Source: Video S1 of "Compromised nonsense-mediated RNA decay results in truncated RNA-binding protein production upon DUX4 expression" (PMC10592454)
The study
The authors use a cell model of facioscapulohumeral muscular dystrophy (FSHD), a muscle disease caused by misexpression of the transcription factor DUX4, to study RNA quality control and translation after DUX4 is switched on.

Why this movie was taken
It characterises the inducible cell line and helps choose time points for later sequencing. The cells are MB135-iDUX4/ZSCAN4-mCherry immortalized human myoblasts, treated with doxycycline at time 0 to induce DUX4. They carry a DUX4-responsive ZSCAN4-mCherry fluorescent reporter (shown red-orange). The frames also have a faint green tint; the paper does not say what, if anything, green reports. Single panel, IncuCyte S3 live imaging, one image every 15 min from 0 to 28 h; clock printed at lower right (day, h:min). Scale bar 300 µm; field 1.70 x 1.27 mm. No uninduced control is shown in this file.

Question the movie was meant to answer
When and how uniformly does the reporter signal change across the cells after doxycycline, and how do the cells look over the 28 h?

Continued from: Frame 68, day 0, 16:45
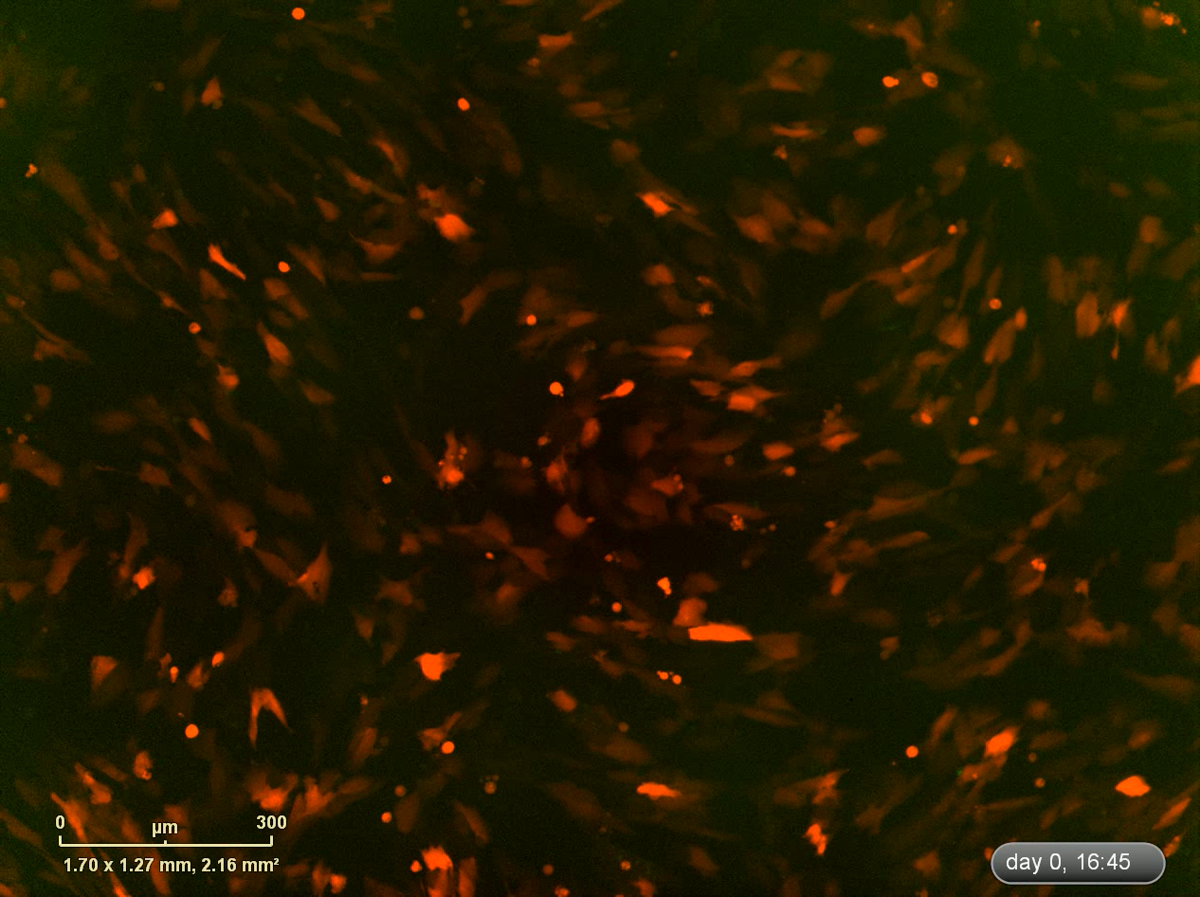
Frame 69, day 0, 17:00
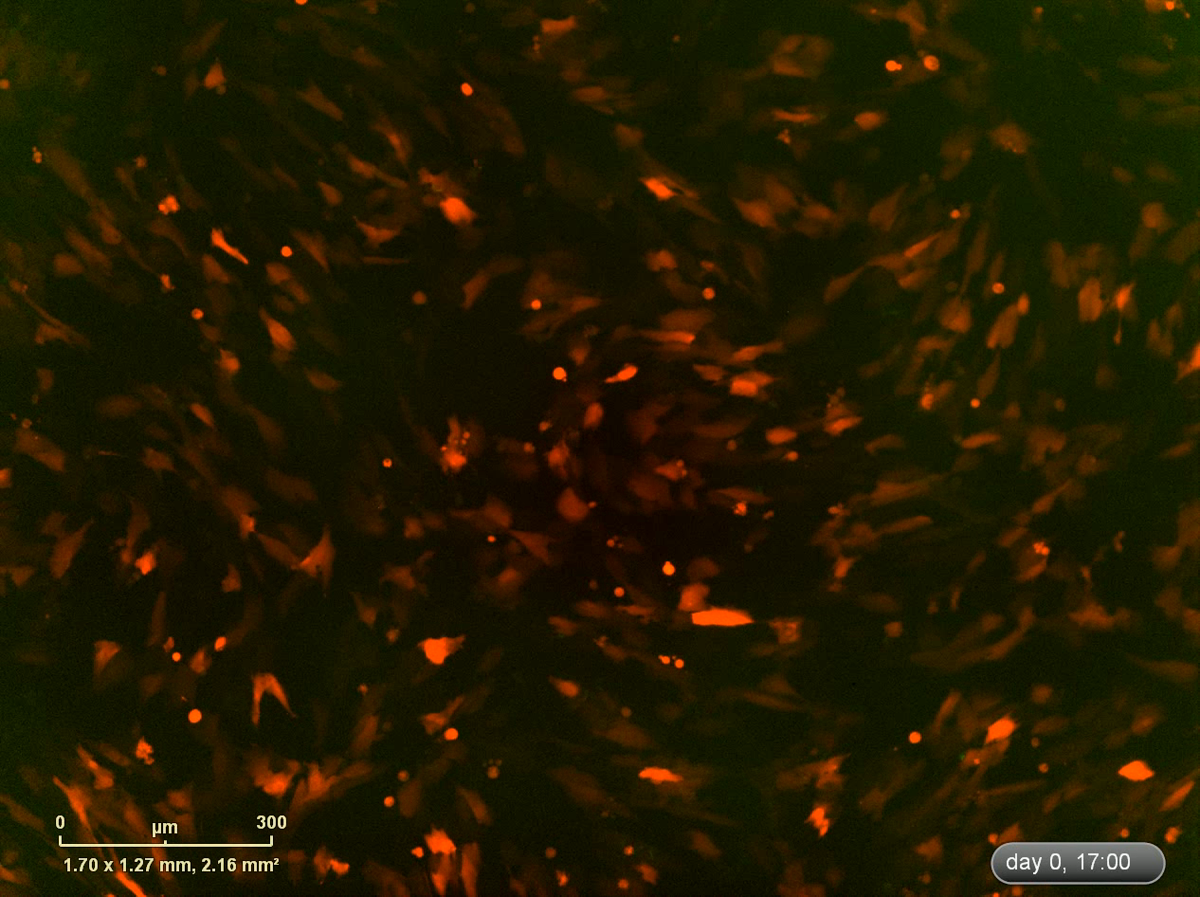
The blebbing myoblasts near the centre are now settling into a quieter, rounded state while others begin to collapse. The knobbly cell above the intense one becomes a smooth sphere with a small bud, and a grainy body higher up rounds into a sphere in the same 15 minutes. Their blebs have probably retracted or been absorbed as cortical contraction weakened, and retained mCherry still argues against gross rupture.

The grainy cluster to the upper right of the intense cell draws into a tighter body, so I was too quick to count it as broken up; at least part of that texture was probably blebs on a still-connected cell.

Next to the intense cell, a dim, broad myoblast shrinks into a brighter, mottled, lobed body, and a bright angular cell in the upper left becomes lobed. Both look like early blebbing, again at very different mCherry levels. The intense cell, the nearby teardrop and most of the layer remain attached.

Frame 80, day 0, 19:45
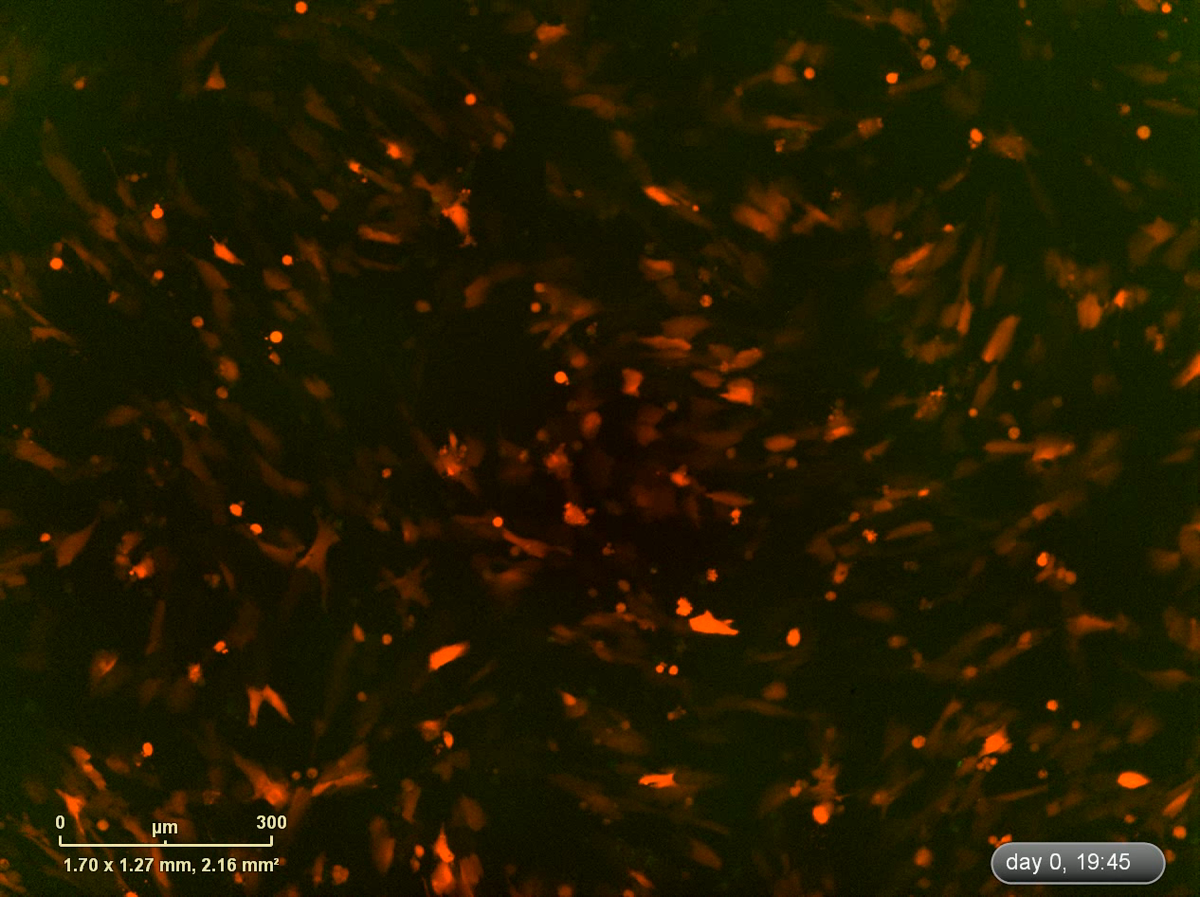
DUX4-expressing myoblasts are being lost steadily, one by one: bright rounded bodies are more numerous and the spread layer has lost over a quarter of its area since 17:00, although many cells remain attached. The mottled myoblast beside the intense cell tightens into a compact body by 17:30 and a smooth oval by 18:30, retaining mCherry, which supports the earlier reading of blebbing followed by quiet rounding. The sphere above the intense cell disappears between 18:00 and 18:30, by detachment or leakage of mCherry after membrane rupture.

The sequence is not fixed, as my earlier summary implied: a sphere in the lower left becomes knobbly by 18:00, then a smoother oval by 19:15, so blebbing can also follow rounding. The central myoblast that rounded and then respread by 12:30 stays broad and dim until about 18:30, then contracts into a bright, knobbly body by 19:30. Its recovery lasted about six hours and was probably a reprieve from the same toxicity; its dimness while spread again did not mark safety.

The intense cell shortens but stays attached, while its upper neighbour becomes knobbly. A lobed, bright cell to their left re-elongates, so contraction alone does not mean commitment to death.

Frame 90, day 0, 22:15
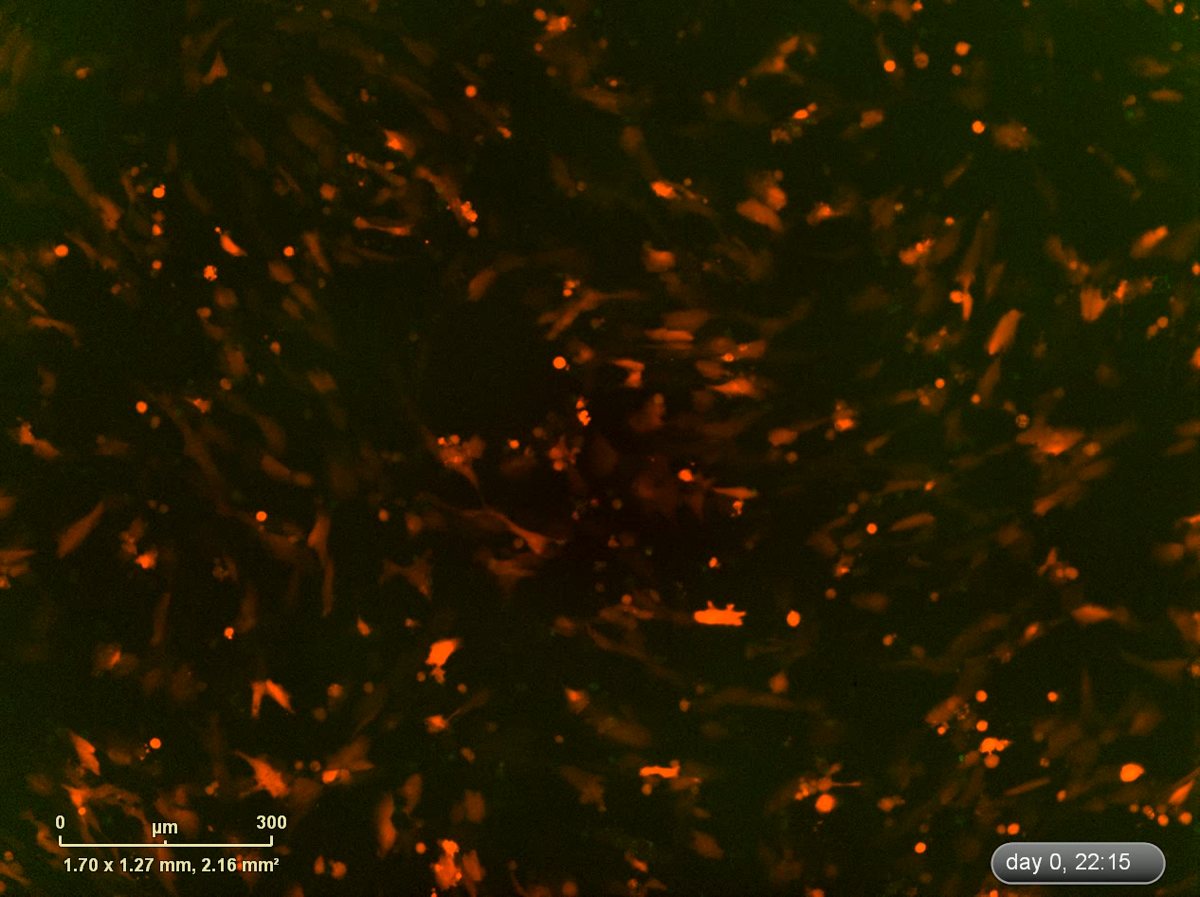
DUX4-expressing myoblasts keep dying singly, and dead cells are now being cleared from the layer as well as forming. The knobbly cell above the intense one stretches and breaks up by 20:30, is two round pieces at 21:00 and is gone by 21:30. Near the centre, the cell that once rounded and respread is still bright and knobbly at 21:15, a cluster of faint fragments at 21:30, and then largely disappears, so its earlier recovery did not save it. Such a sharp loss of signal in 15 min fits mCherry leaking after membrane rupture; other fragments may simply detach, so the visible bodies undercount total deaths.

Clearance time varies widely: a grainy cell to the upper right of the intense one rounds into a smooth sphere by 20:15 and still holds mCherry two hours later. New collapses continue, including a dim oval cell near the centre that becomes bright and slender by 21:30 and knobbly by 22:15.

The intense cell grows blunt knobs along one edge from 21:00, perhaps blebs or retracting protrusions, but remains attached alongside many dim spindles. mCherry in these survivors changes little.

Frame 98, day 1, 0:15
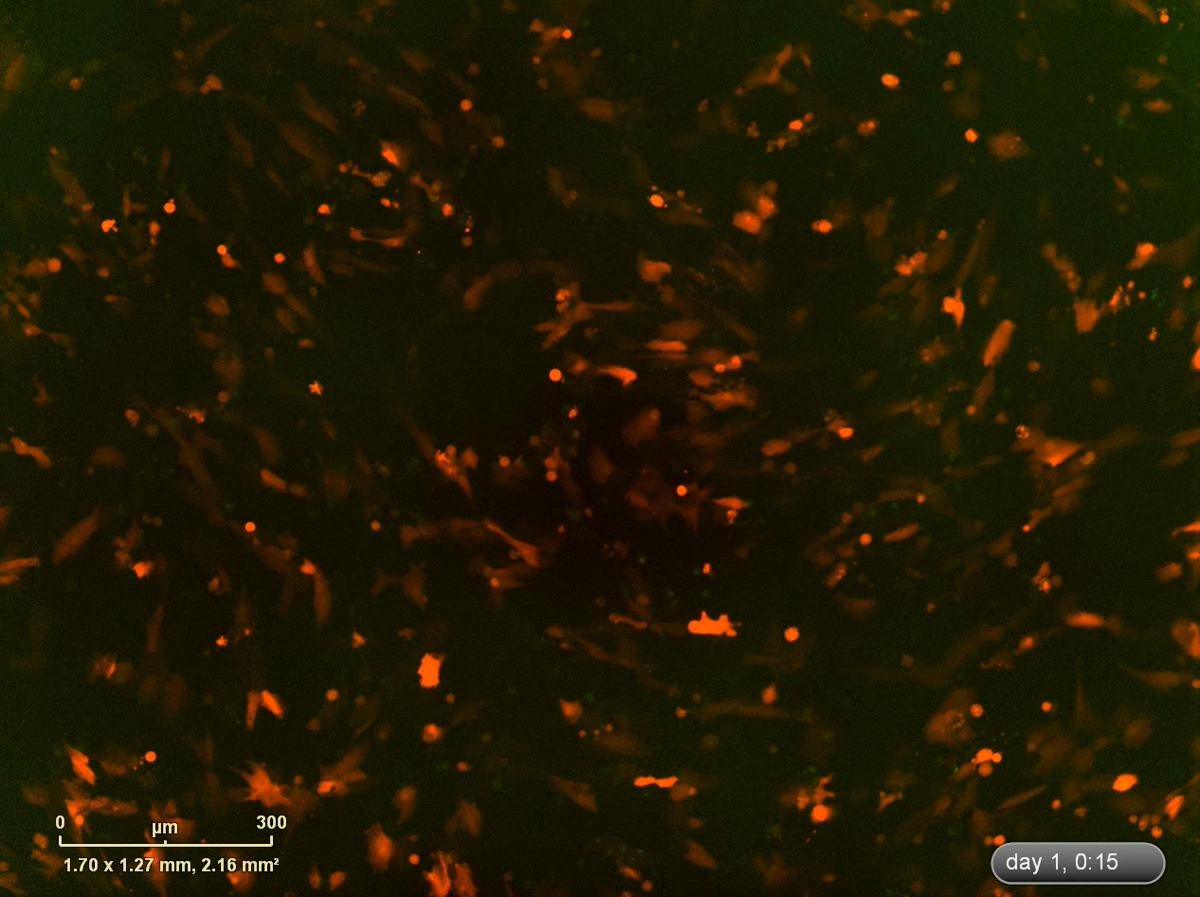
DUX4-expressing myoblasts keep failing one at a time, and both the collapse and the clearance that follows can be quick. Near the centre, the dim cell that turned bright and knobbly by 22:15 breaks into smaller pieces by 23:00, leaving little more than a small spot by 0:15. Its fragments have probably detached or leaked their mCherry. Left of the intense cell, a dim myoblast turns grainy by 23:00, and only a narrow strand remains by midnight. To the upper left, a dim oval cell shrinks after 23:30 into a bright, star-shaped body, again probably concentrating existing mCherry.

Other cells retract without collapsing. The myoblast with a long, thin process toward a knobbly cluster loses that link between 23:30 and 0:15 but keeps its tapered body. The intense cell remains attached with its blunt knobs, whose persistence for three hours favours stable protrusions over active blebs, although 15-min sampling is coarse. Many dim spindles survive without a clear mCherry rise.

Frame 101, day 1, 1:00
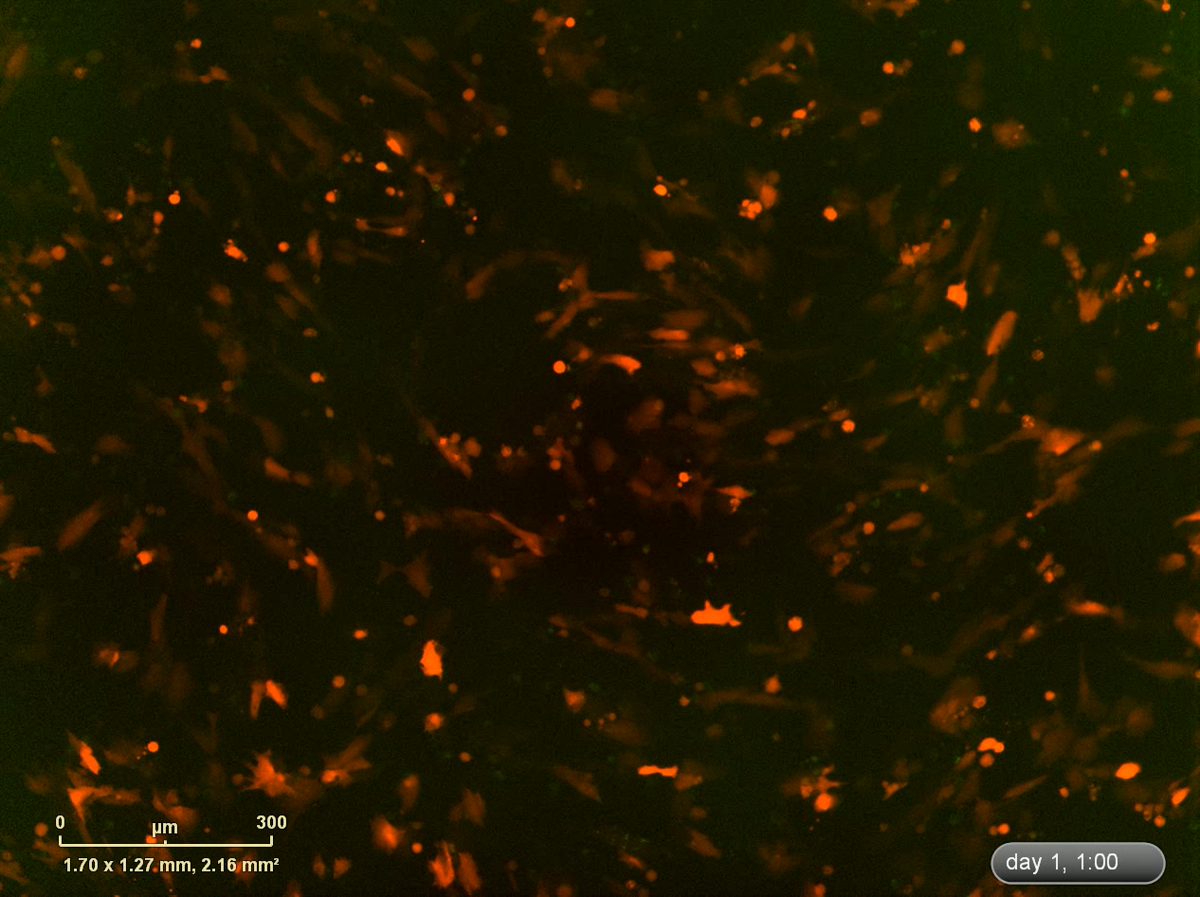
DUX4-expressing myoblasts continue to die singly, with blebbing, rounding and break-up all running at once in different cells. In the upper right of the layer, one of a touching pair is a smooth, compact body at 0:15 and a tight cluster of round lobes from 0:30 onward, while its partner stays broad and dimmer. This fits a contracting cortex pushing out blebs, or early fragmentation; the lobes still touch, so separation is not established. Further up, a smooth oval body becomes double-lobed by 0:30, then shrinks to a smaller sphere with a faint piece beside it.

Other cells quieten. The star-shaped body to the upper left of the intense cell becomes a small sphere by 1:00, and a body with a grainy cap to its upper right smooths into a sphere. Their retained mCherry argues against gross membrane rupture.

The intense cell stays attached, but its knobs shift slightly, so they are still being remodelled. Many dim spindles survive with little change in mCherry.

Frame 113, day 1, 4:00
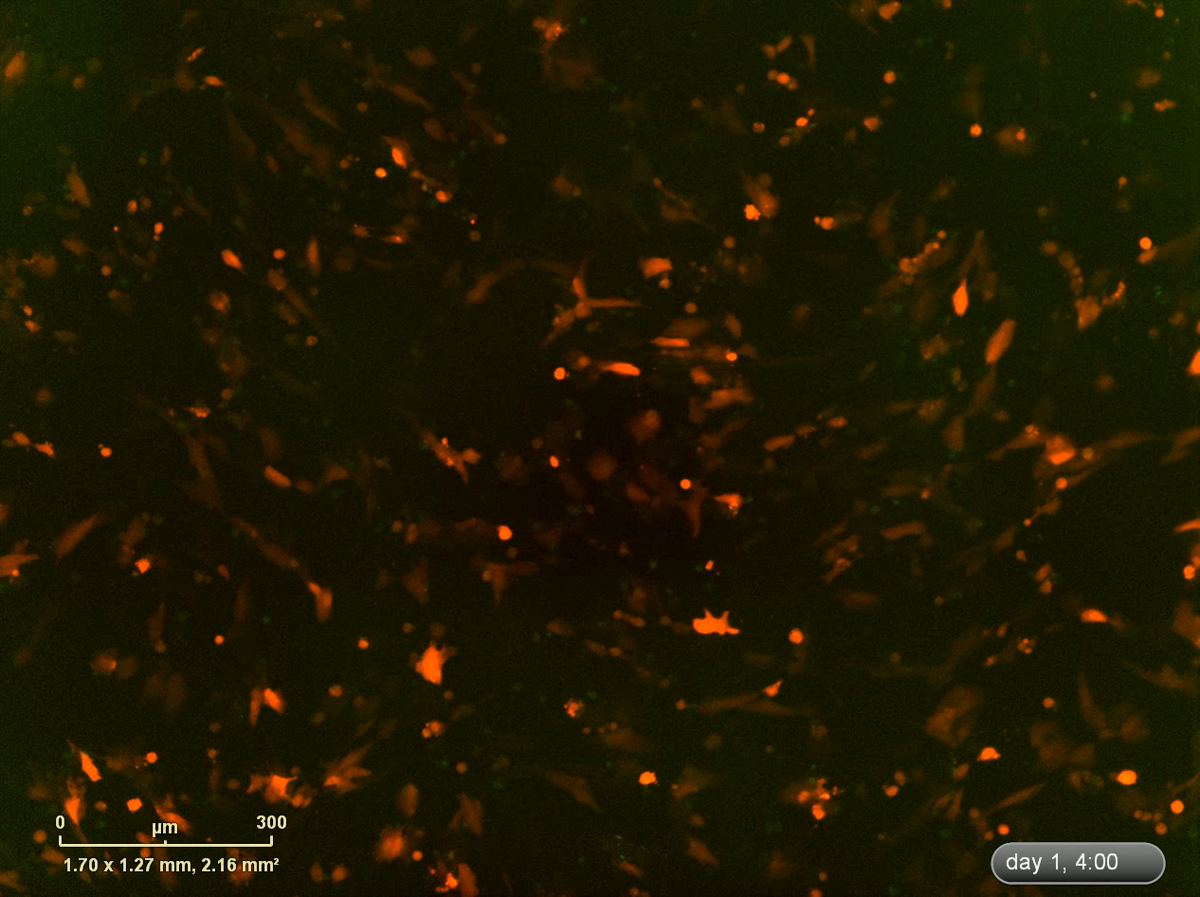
DUX4-expressing myoblasts are still dying one at a time at 28 h, and one cell above and left of the intense cell shows the shape sequence clearly. It is a dim, elongated cell at 1:00, narrows by 2:30, brightens into a teardrop at 3:00, then draws in its tail and is a compact body by 4:00. Failing end adhesions and actomyosin contraction probably drive this, concentrating mCherry the cell already held. Below the intense cell, a bright bar-shaped myoblast shortens more steadily. To its upper left, a dim angular cell turns grainy only between 3:30 and 4:00, probably blebbing or fragmenting.

The star-shaped body that had become a sphere breaks into faint fragments at 1:15 and is gone by 1:30, so smooth rounding can precede rupture within an hour or so. Another bright body, above the intense cell, turns knobbly from 1:30 to 2:30 and smooths again by 3:00.

The intense cell and many dim spindles remain attached, but the spread layer now covers only about 30% of its area at 11:30. Reporter onset was thus fairly synchronous, but output and death were not; without an uninduced control, the death caused by DUX4 cannot be quantified.

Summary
Doxycycline starts a relay in these myoblasts: the DUX4 transgene is transcribed, and DUX4 protein then drives the ZSCAN4 promoter and mCherry. At 0:00 only about eight cells are positive, so some have leaky transgene expression or DUX4-independent reporter activity; these brighten slowly from the first hour, too early to credit to the drug. The first faint new cells rise at 1:45–2:00, more follow at 2:30, many are obvious by 3:15 and positive cells occupy most of the field by 4:15. Cells then mainly accumulate mCherry until about 7:00, revealing a dense, swirling layer of spindles. By 9:15 many are shorter. Isolated cells collapse from about 10:00–11:15, and losses increase after 13:30. Dying cells contract, bleb, round or fragment in varying order, probably through cortical contraction and failing adhesion; apoptosis is plausible but unmarked. Some bodies vanish within hours, by detachment or mCherry leakage, while others persist. By 28 h the spread layer covers about 30% of its area at 11:30, though the intense cell and many dim spindles remain attached.

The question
The movie answers this partly. Reporter timing is clear: onset falls between about 2:00 and 4:15, broadly synchronous among visible cells. This fits other work on MB135-iDUX4 myoblasts, where DUX4 protein and ZSCAN4 mRNA first appear at 2 h (PMC10655719). Output is uneven, with few intense cells among many dim ones at 5:30 and 11:15. The responding fraction cannot be measured, because non-responders are dark without a transmitted-light image. Cell appearance is also clear: mostly attached spindles at 5:30, scattered collapse by 11:15, frequent rounded or fragmented cells by 14:30–17:00, and a depleted layer at 28 h. Without an uninduced control, the movie cannot show how much of the rise or death is caused by DUX4.

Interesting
1. Reporter brightness does not predict fate in the cells followed: the intense cell survives while dim neighbours collapse. Survivors may tolerate DUX4, or mCherry may track its dose poorly. I am confident of the examples, not of a population-wide rule. Track cells with a DUX4 label and a viability dye, correcting mCherry for cell volume.

2. Recovery can be temporary. The central cell rounds by 10:00 and respreads by 12:30, but contracts again after 18:30 and breaks into fragments at 21:30. Its first rounding may be reversible stress or delayed mitosis; another cell rounded and apparently divided within an hour at about 3:30. I am sure of the sequence, unsure of its cause. Test with a chromatin marker, a caspase reporter and doxycycline washout.

3. Small bodies in the unidentified second channel with little mCherry accumulate late: about five in the field through 17:00, about 30 at 22:15 and about 90 at 28 h. They could be autofluorescent debris, or dead cells that have lost mCherry; a death dye is possible if one was added. I am confident of the increase, not of their identity. Test with single-channel images, dye-free and uninduced controls, and Annexin V.

